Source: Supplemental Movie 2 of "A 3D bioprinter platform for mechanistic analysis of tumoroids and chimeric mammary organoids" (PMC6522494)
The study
The authors use a low-cost 3D bioprinter to place small groups of human breast cancer cells, alone or together with non-tumorigenic human mammary epithelial cells (MCF-12A), inside rat-tail collagen I gels, and study the structures that grow, including mixed (chimeric) organoids.

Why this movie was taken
It is part of the description of chimeric organoids, made from MCF-12A cells and a cancer line, here MCF-7 (luminal breast carcinoma). In the paper's mixed prints the ratio was 5 MCF-12A to 1 cancer cell, about 40 cells per deposit; the exact print pattern and culture age for this movie are not stated. MCF-7 cells carry GFP (green); MCF-12A cells carry RFP, but no red is shown in the frames. The source of the fainter green signal is not stated. Single panel, time lapse, 76 frames; the printed clock runs from 13:57 on 2017-03-03 to 02:27 the next day, 12.5 h, so about 10 min per frame if evenly spaced. No scale bar.

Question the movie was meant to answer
How do the green MCF-7 cells behave over time within a chimeric organoid?

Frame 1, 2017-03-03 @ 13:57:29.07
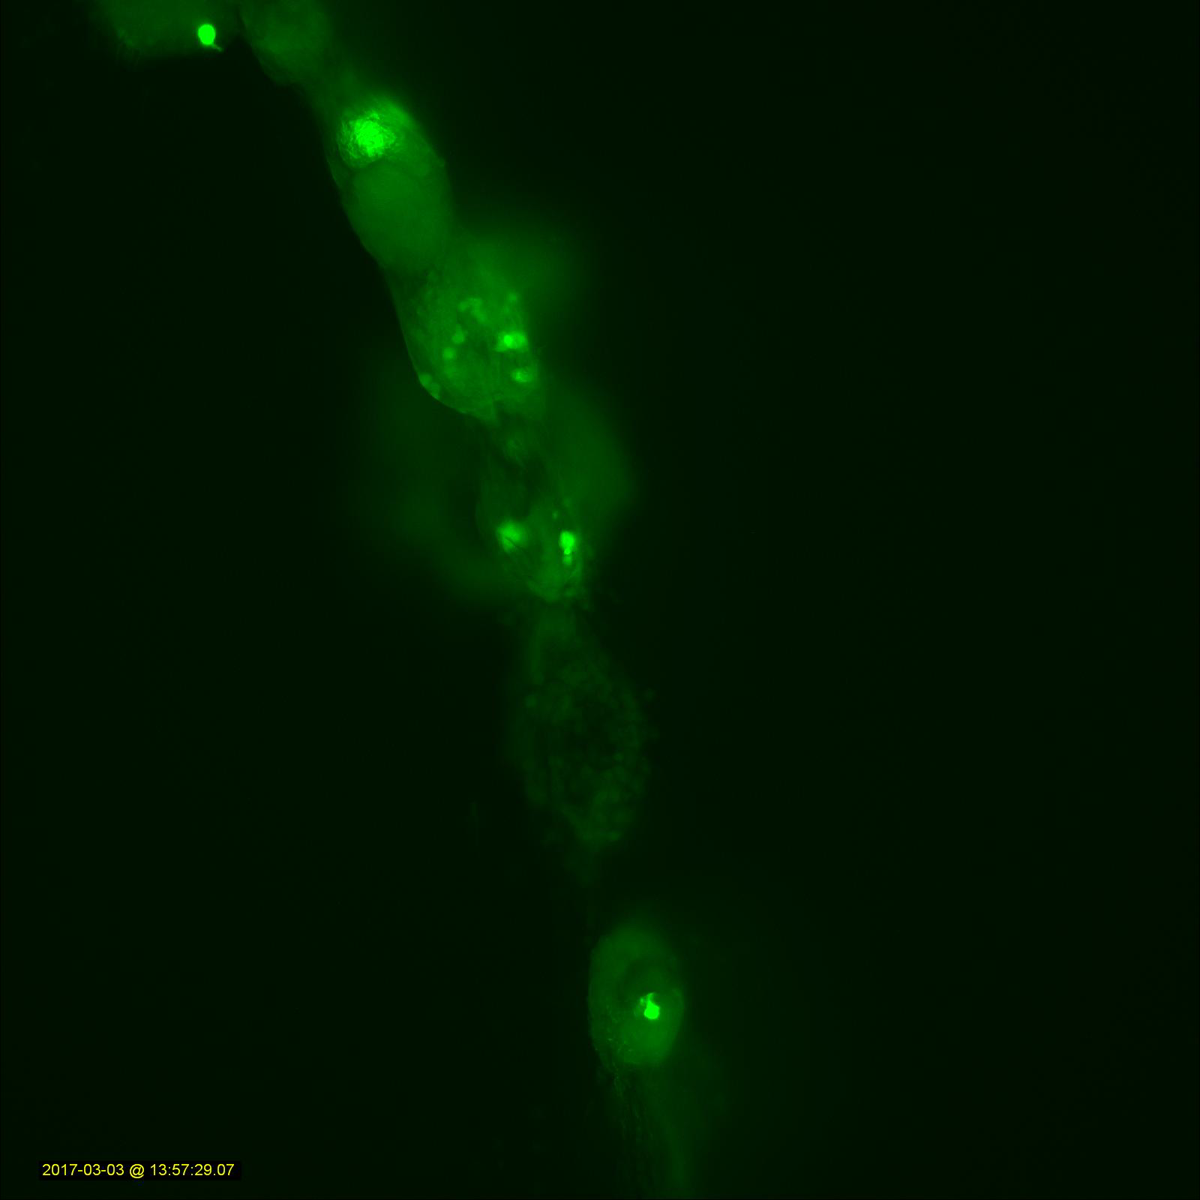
The mammary epithelial and carcinoma cells have already assembled into a chain of rounded multicellular bodies joined by narrower bridges, probably the outcome of neighbouring deposits growing and merging; printed MCF-12A deposits are known to fuse into continuous structures this way, with cells of neighbouring deposits intermingling [PMC6180647]. MCF-12A cells should form most of this tissue, although their RFP is not shown. The dim signal outlining the bodies could be autofluorescence, out-of-focus light or weak GFP, so it cannot by itself assign cells to a lineage.

The brightest GFP marks the likely MCF-7 cells, and they are unevenly shared out. One body near the upper end holds a large, swirled, compact patch beside a smooth, dim dome; the next holds many small separate spots, some at its margin. A dimmer textured cluster sits in the bridge just below that spotted body. The lowest body has a single very bright focus with short branched projections, as a live cell reaching between neighbours or shed fragments might show, and the body above it has almost none.

In other epithelia, cadherin junctions hold cells together while actomyosin and integrin attachments to matrix let them crawl, exchange neighbours or rotate collectively. The movie asks whether the MCF-7 cells stay fixed, move with their hosts or travel independently. One frame cannot tell, nor can it separate live cells from bright debris.

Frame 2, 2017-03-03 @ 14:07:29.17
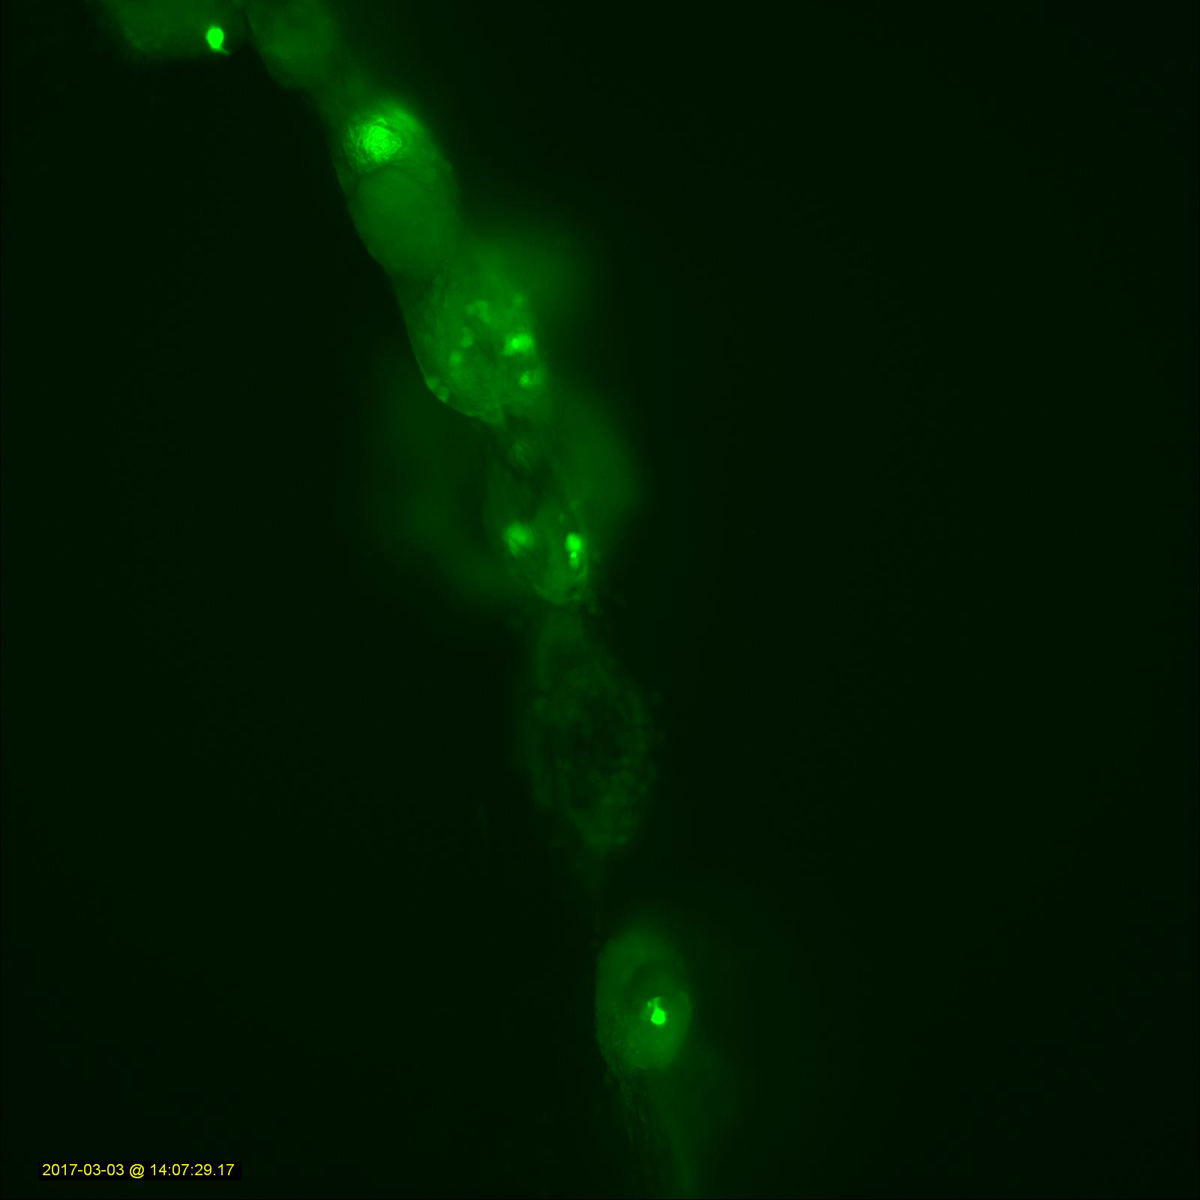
The MCF-7 cells largely keep their places over these ten minutes. Every bright GFP focus, from the upper end of the chain to the lowest body, shifts by about the same small amount in the same direction, as do the dim tissue outlines. Such a uniform shift is best explained by the gel or stage drifting, so it is not evidence of migration. Relative to their hosts, the scattered cells in the spotted body and the paired clusters below it hold the same arrangement, as expected if they are lodged among neighbours by adhesion, although slow crawling would be hard to detect in so short a time.

The one possible local change is in the compact patch, where the fine swirls look different and more rounded while the patch stays beside the smooth dome. Its cells may be shuffling or turning together, but a slight change of focus could do the same; continued reorientation in one direction would favour rotation.

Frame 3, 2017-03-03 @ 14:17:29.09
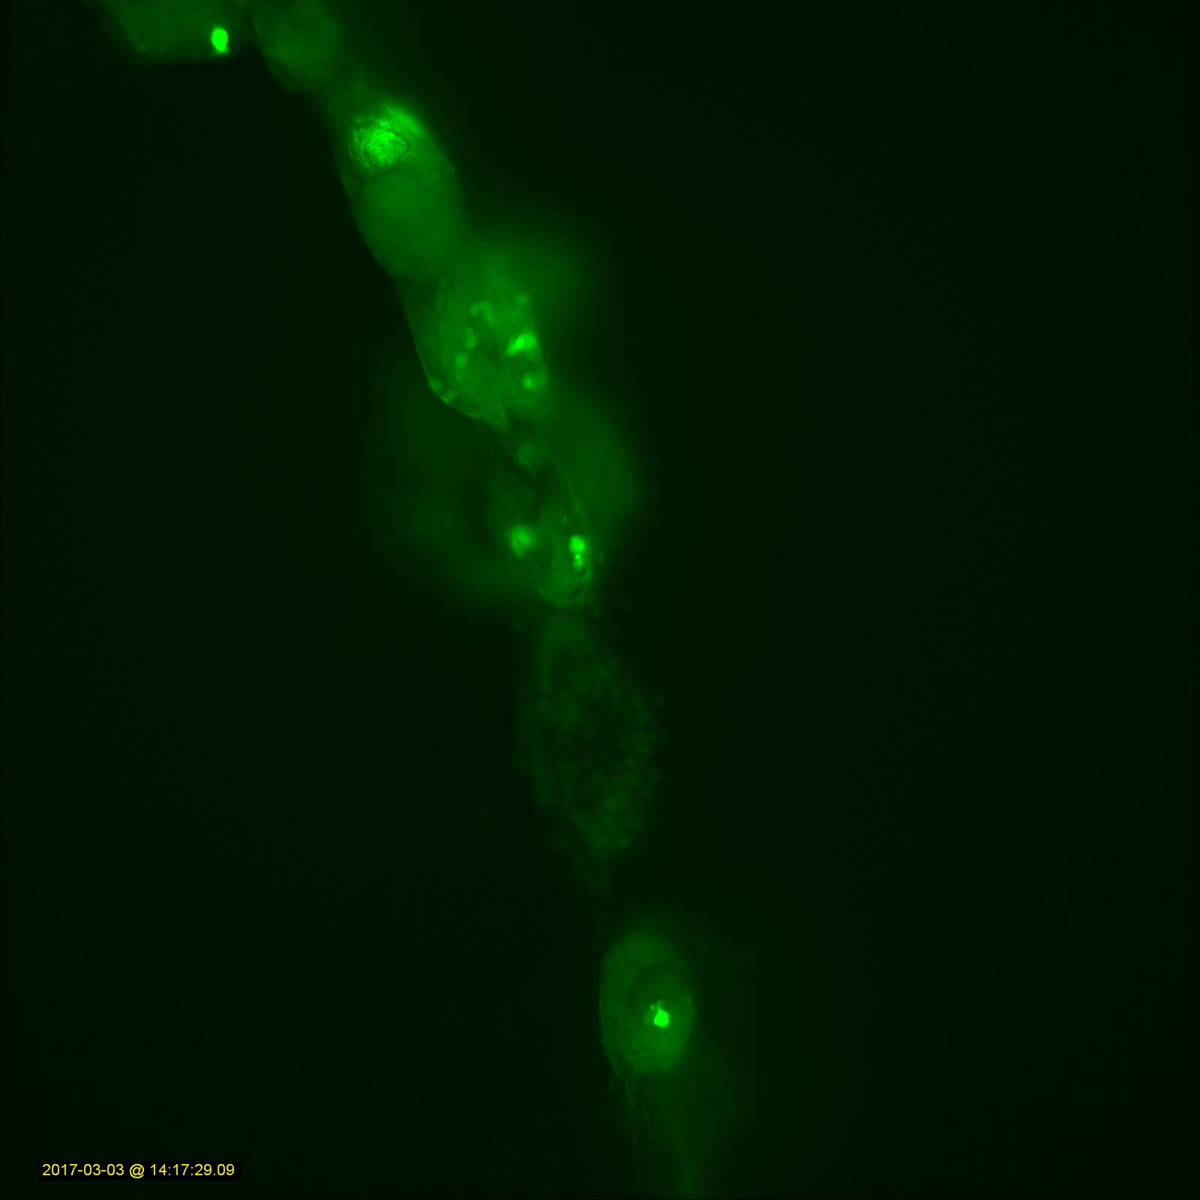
The MCF-7 cells in the compact patch are probably rearranging inside a host body that itself stays put. The patch's intense core has dimmed and spread into looser curved strands, while GFP along the adjacent outer flank has brightened into a crescent; the smooth dome beside it keeps its shape. This strengthens the earlier hint of local change, because the spotted body below remains about as sharp, making a focus change across the whole field less likely. Cells turning or sliding as a group could carry fluorescent neighbours to the flank, but a local tilt or movement in depth could do the same, and no single cell can be tracked to establish rotation.

In the spotted body, the brightest MCF-7 cell or small cluster looks more elongated and angular without changing place, perhaps through active shape change while still held by neighbours. The other foci keep their arrangement, apart from the same slight shared drift.

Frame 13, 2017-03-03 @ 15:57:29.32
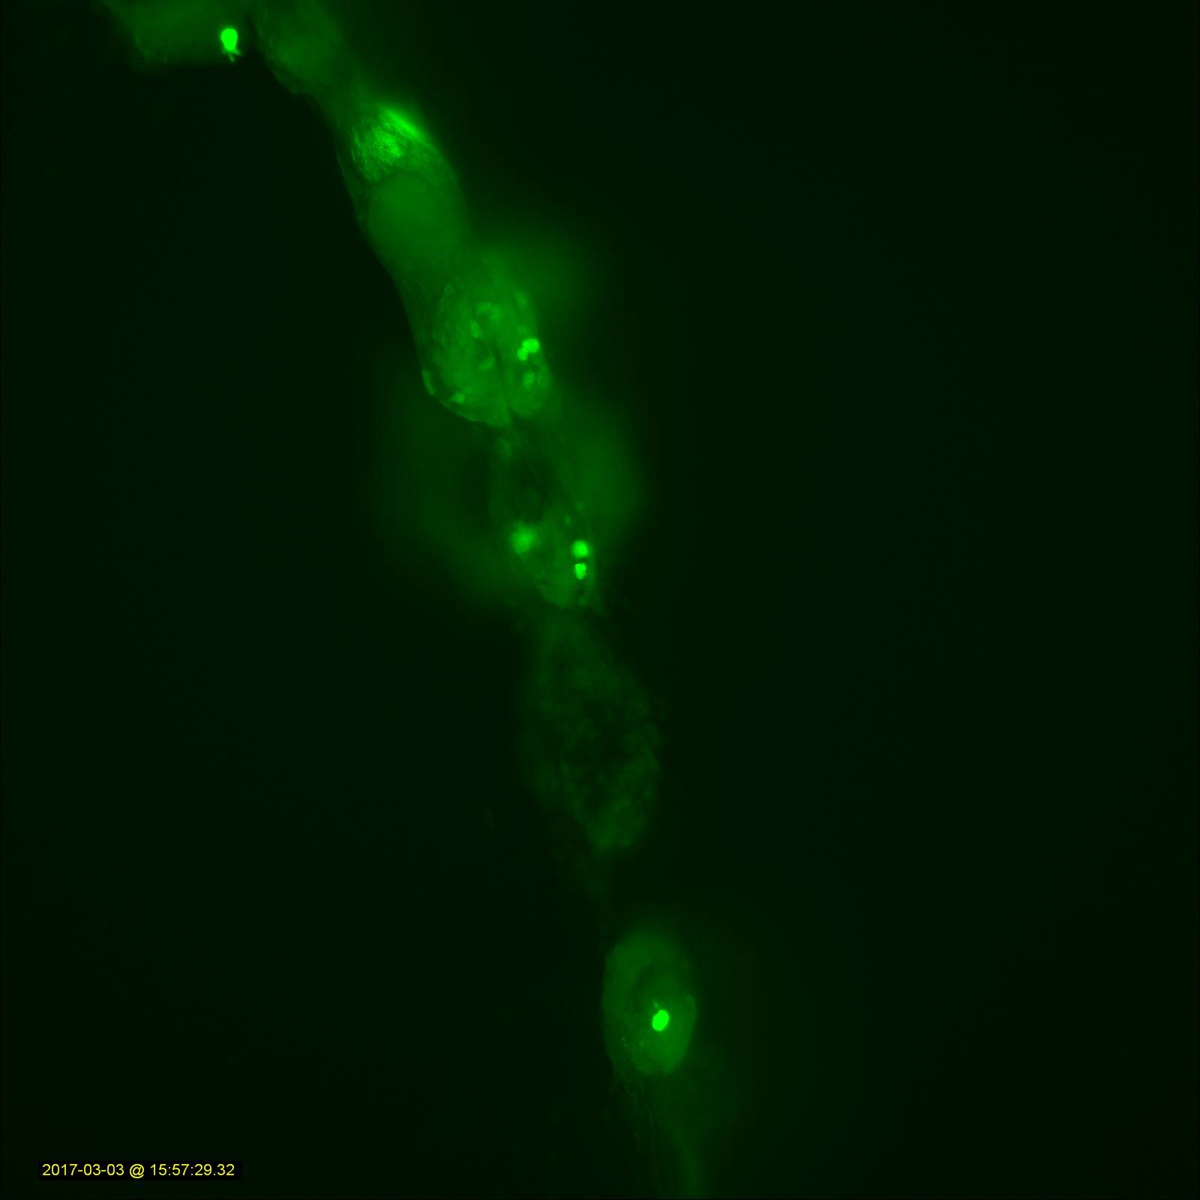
The MCF-7 cells are rearranging locally while staying inside their host bodies, and one of them clearly travels. In the spotted body a small focus leaves its place near one flank and moves steadily toward the centre, covering about two of its own widths in these 100 minutes while the host outline and the foci nearer the upper end hold still. Drift cannot explain this; the cell either crawls between its neighbours or is carried by them. The brightest bar-like focus at the opposite margin becomes two-lobed and tilted, probably two adhering cells changing shape or pivoting.

In the compact patch, the change seen earlier is not a steady trend. The swirled core brightens again and the crescent fades for about the first hour, and only in the last half hour or so does the core dim while the outer flank becomes a bright streak along the organoid's edge. Cells sliding or turning as a group, with some flattening against the margin, would fit, although tilting of the body in depth could do the same.

Further down, the elongated focus near the margin resolves early into two rounded foci that stay close together, with a slightly wider gap. They could be two neighbours loosening contact or daughters after division, but no division is visible. The lowest body's focus loses its short projections and rounds up without travelling, as a live cell retracting them would, though a dying cell can also round up. No cell visibly crosses a bridge.

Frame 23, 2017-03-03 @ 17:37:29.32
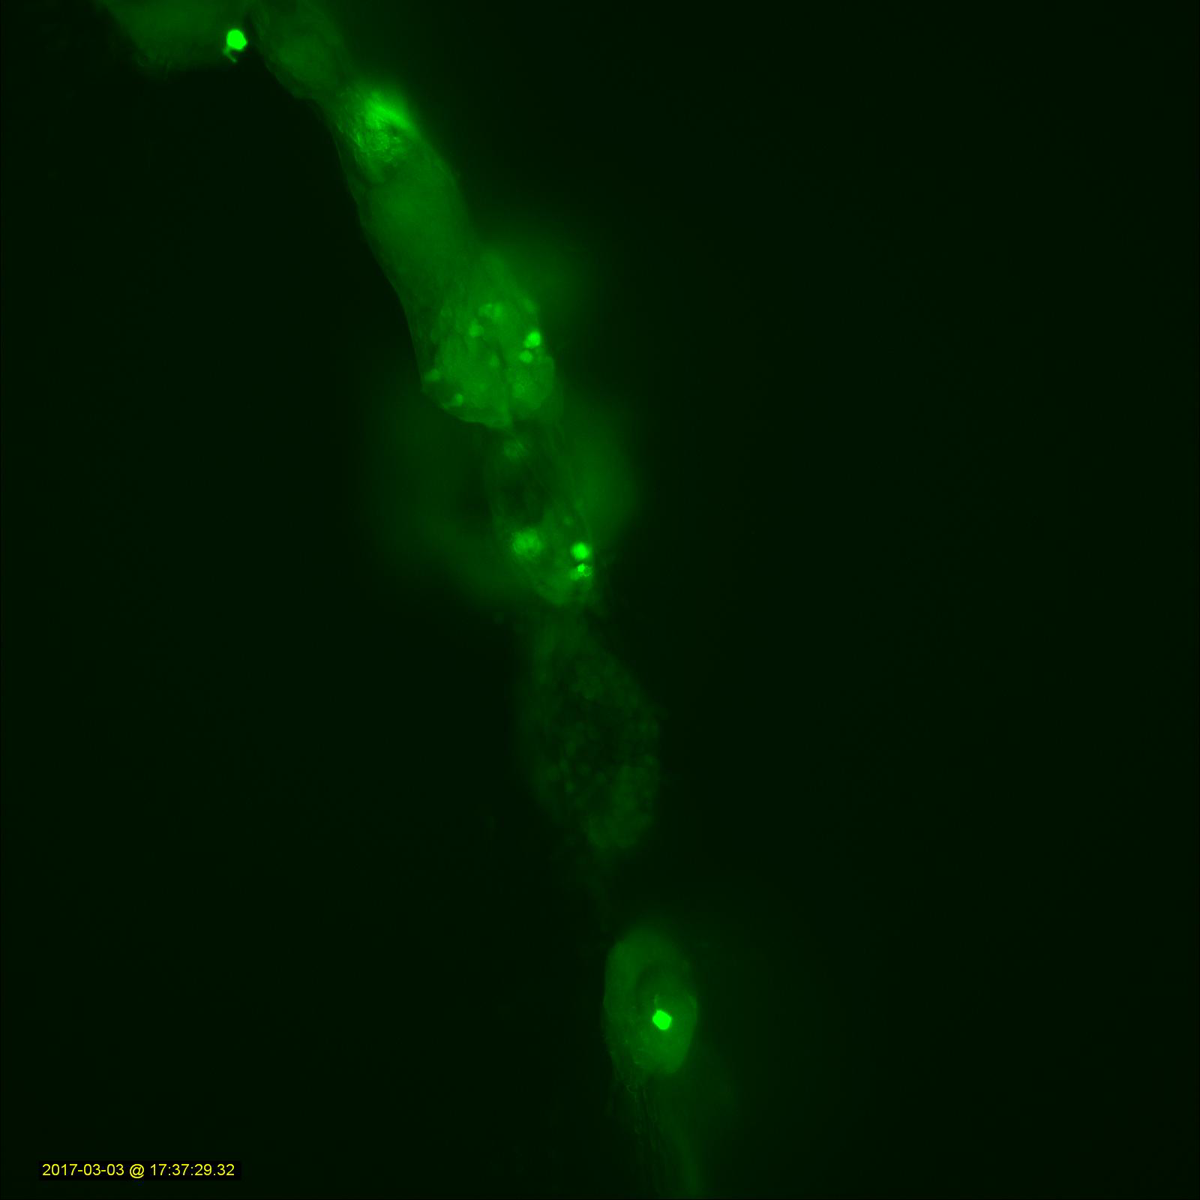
The MCF-7 cells keep rearranging within their hosts, and the compact patch now moves as well as reshapes. Its brightest cells shift gradually up the chain, away from the smooth dome, while the marginal streaks blur into a broad cap and the swirled core dims. The nearest bright focus above shifts sideways instead, so drift of the whole gel cannot explain this. The cells probably slide together, or the host tissue contracts and carries them; tilting in depth remains possible, especially as the dome's edge has softened.

In the spotted body, the two-lobed focus separates into distinct spots lined up along the margin, with a slight advance up the chain. This supports two cells pivoting and loosening contact more than one cell reshaping. The pair farther down does not keep separating: its gap narrows slightly and its lower member becomes irregular, from protrusion, blebbing or breakdown. No cell visibly crosses a bridge.

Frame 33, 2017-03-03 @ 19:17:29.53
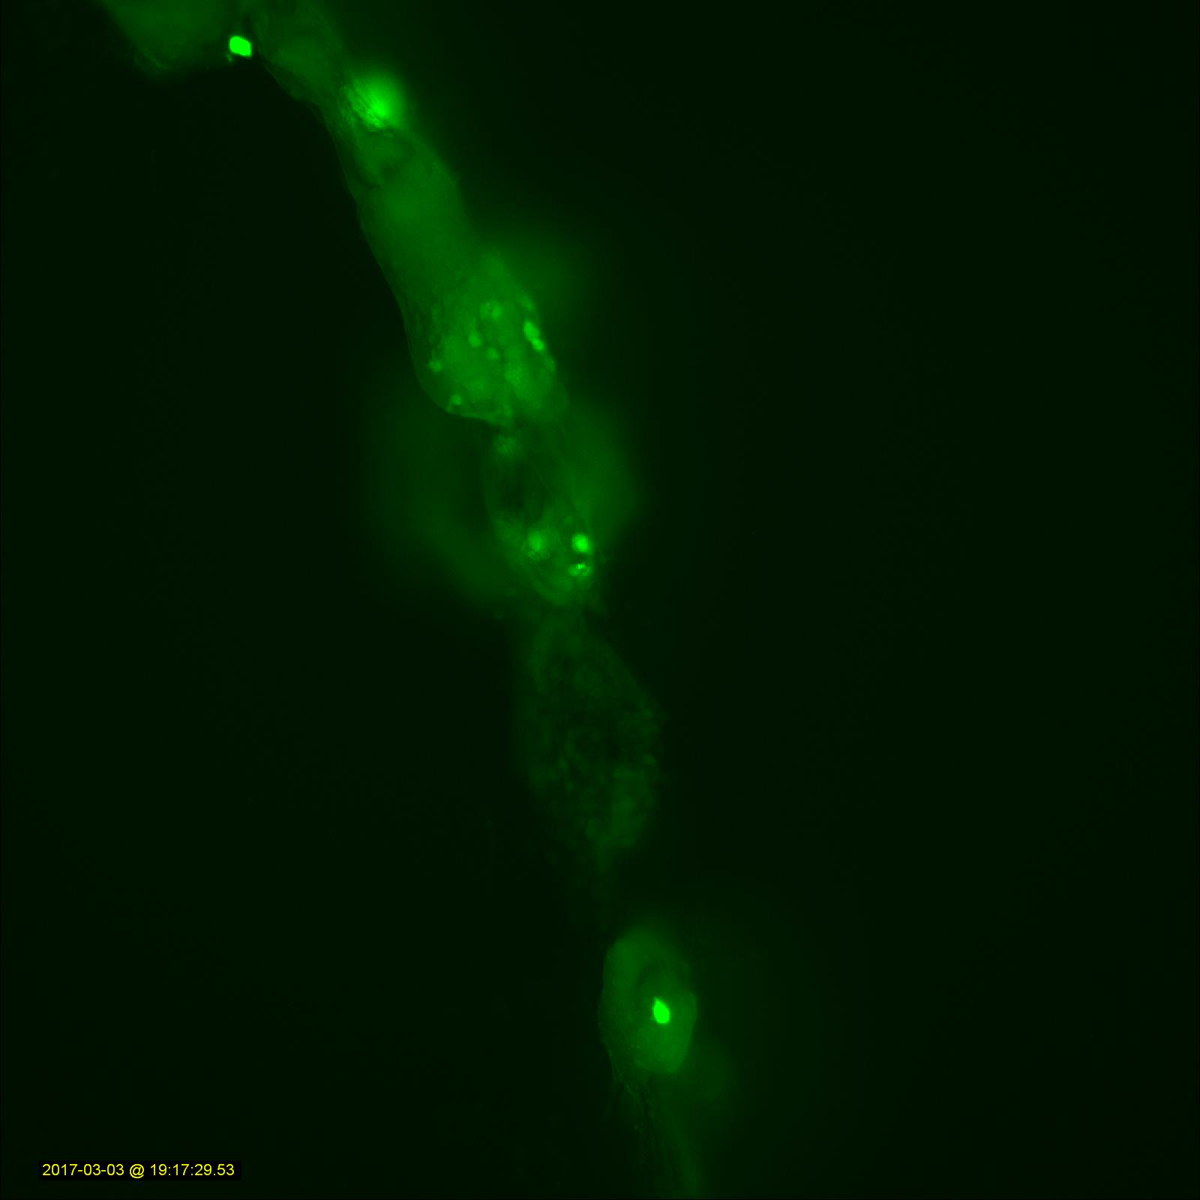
The MCF-7 cells of the compact patch are gathering into a tighter cluster and leaving their former place. The swirled core gradually empties, exposing a smooth, dim rounded body, while GFP condenses into a bright knob farther up the chain. Because the dome and host outline barely move, the patch probably slides as a cohesive sheet over its neighbours, pulled together by cell contacts and actomyosin tension. The knob's blurred outer side suggests that it bulges out of focus, so rolling in depth could contribute.

In the spotted body, the two marginal spots first come together into one rounded focus, then stretch along the edge as a two-lobed streak. The earlier separation was therefore not sustained; two adhering cells repeatedly changing shape or pivoting fits better. Below, a dimmer cluster edges toward the bright pair within the same host. The lowest body's focus elongates again, favouring a live, shape-changing cell, though turning debris remains possible. No cell visibly crosses a bridge.

